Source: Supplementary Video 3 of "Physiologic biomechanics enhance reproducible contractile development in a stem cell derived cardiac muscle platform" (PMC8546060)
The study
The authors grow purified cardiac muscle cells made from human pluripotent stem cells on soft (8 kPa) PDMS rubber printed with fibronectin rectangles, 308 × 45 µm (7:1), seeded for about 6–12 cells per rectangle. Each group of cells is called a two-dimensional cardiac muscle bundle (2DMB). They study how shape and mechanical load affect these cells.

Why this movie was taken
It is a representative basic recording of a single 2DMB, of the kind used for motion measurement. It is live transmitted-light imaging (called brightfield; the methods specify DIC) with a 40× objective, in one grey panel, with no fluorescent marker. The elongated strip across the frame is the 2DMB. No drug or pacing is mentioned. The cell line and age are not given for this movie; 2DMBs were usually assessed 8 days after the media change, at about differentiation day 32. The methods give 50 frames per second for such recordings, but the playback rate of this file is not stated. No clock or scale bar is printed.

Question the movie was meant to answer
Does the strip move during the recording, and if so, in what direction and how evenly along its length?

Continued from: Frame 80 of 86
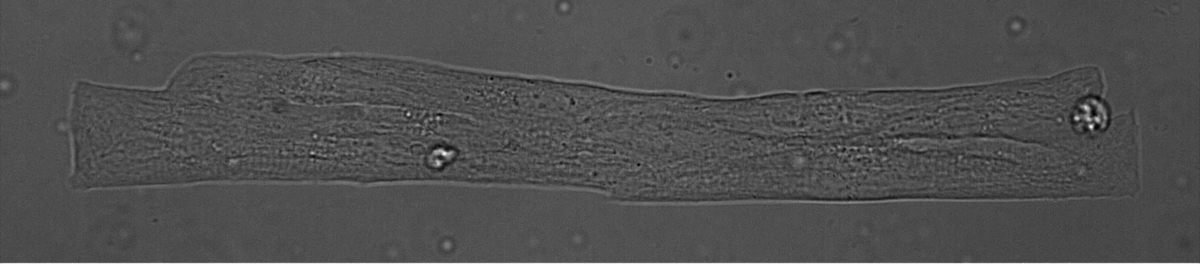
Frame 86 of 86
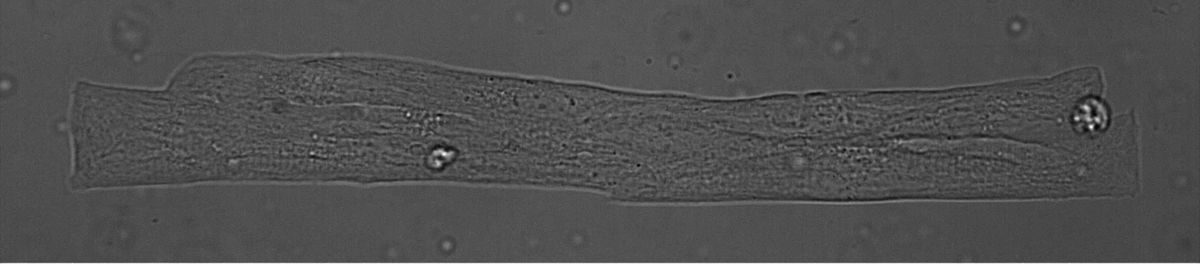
The bundle stays in diastole to the end of the recording: both ends, the rounded body, the smooth flap and its terminal edge hold position. Passive tension is probably still balanced by the adhesions and rubber, with calcium too low for visible shortening. At 50 frames per second, counting skipped frames, about 1.75 s has passed since the beat began, so this interval alone implies a rate below roughly 35 beats per minute.

The movie therefore shows one complete twitch, directed almost wholly along the long axis, as expected from lengthwise myofibrils. Both ends moved inward by similar amounts, about 7–8 µm, with the upper corner of the end away from the rounded body going farther. The interior was uneven: the lower-edge step swung about 2 µm one way and then about 1 µm past rest the other way, strands slid past one another, the two halves peaked at different times, and the flap followed late in both directions. Relaxation outlasted shortening, consistent with slow calcium removal and elastic recoil. The beat was probably spontaneous, since no pacing is mentioned, but one beat can't establish its rhythm or pacemaker site.

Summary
This bundle is a thin sheet of human stem-cell-derived cardiomyocytes whose lengthwise texture and cross-bands about 2.1 µm apart (if it fills its 308 µm rectangle) fit aligned myofibrils. It rests through frame 23, then makes one twitch. The ends start inward at frame 24, and shortening peaks at frames 31–32 at about 5%, matching the 5.0 ± 1.1% reported for such bundles (PMC12784218). Re-lengthening is slow at first, fastest around frames 40–42, nearly complete at 47, and over by about 58. The bundle then rests to frame 86. The file appears to skip about two of every seven camera frames; counting these at 50 frames per second, shortening took roughly 0.2 s, relaxation to frame 47 roughly 0.45 s, and the recording about 2.4 s.

An action potential probably released calcium, letting myosin pull on actin while cell junctions and adhesions passed force into the rubber. Calcium removal then probably let rubber and titin restore length; specks outside the ends moved in and back out with the beat, supporting elastic deformation of the rubber. Frame 86 closely matches frame 1, so the cells kept their attachments. None of these molecules, nor the force, was visible.

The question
Yes, the strip moves: both ends travel inward almost purely along the long axis, by similar amounts of about 7–8 µm, then return. The upper corner of the end away from the rounded body goes about 2 µm farther. Sideways motion is small: the middle bulges about 1 µm while that end narrows. Frames 1, 27, 31, 37 and 47 show this clearly. The motion is nearly symmetric at the ends but not even inside. Displacement is largest at the ends and small in the middle, as expected even for uniform shortening, but interior landmarks also shift in different directions and at different times: the lower-edge step moves about 2 µm away from the rounded body by frame 27, then passes its resting place to about 1 µm the other way by 37. One beat cannot show whether the pattern repeats, and the timing in seconds rests on the assumed frame rate.

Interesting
1. The two halves are out of step. The stretch between the far end and the granular body is shortest at frames 28–29 (about 5.4%) and back at rest length by about 43; the rounded-body side is shortest at 31–34 (about 5.3%) and still about 1% short at 44. Cells may differ in calcium timing, strength or maturity. Fairly sure of the motion, not of the cause; image calcium and sarcomere length together over many beats.

2. The smooth flap lags the rounded body early in contraction (27), keeps moving inward to about 34, is displaced about 1.5 µm farther than the body by 37, and catches up only by 47. It may be a myofibril-poor, passive, viscous region, or may just follow its late-shortening neighbours. Low to moderate confidence on cause; label α-actinin and adhesions, and map substrate traction.

3. Neighbouring strands slide past one another: between frames 28 and 37 the granular body moves about 2.3 µm one way and marks in the upper cell about 2.4 µm the other. A curved line appears in the upper cell near peak shortening (30–31, still faintly visible at 37). This could mean unequal pull and membrane buckling at a border. The sliding is sure, the line's identity uncertain; label membrane and N-cadherin and image in three dimensions.

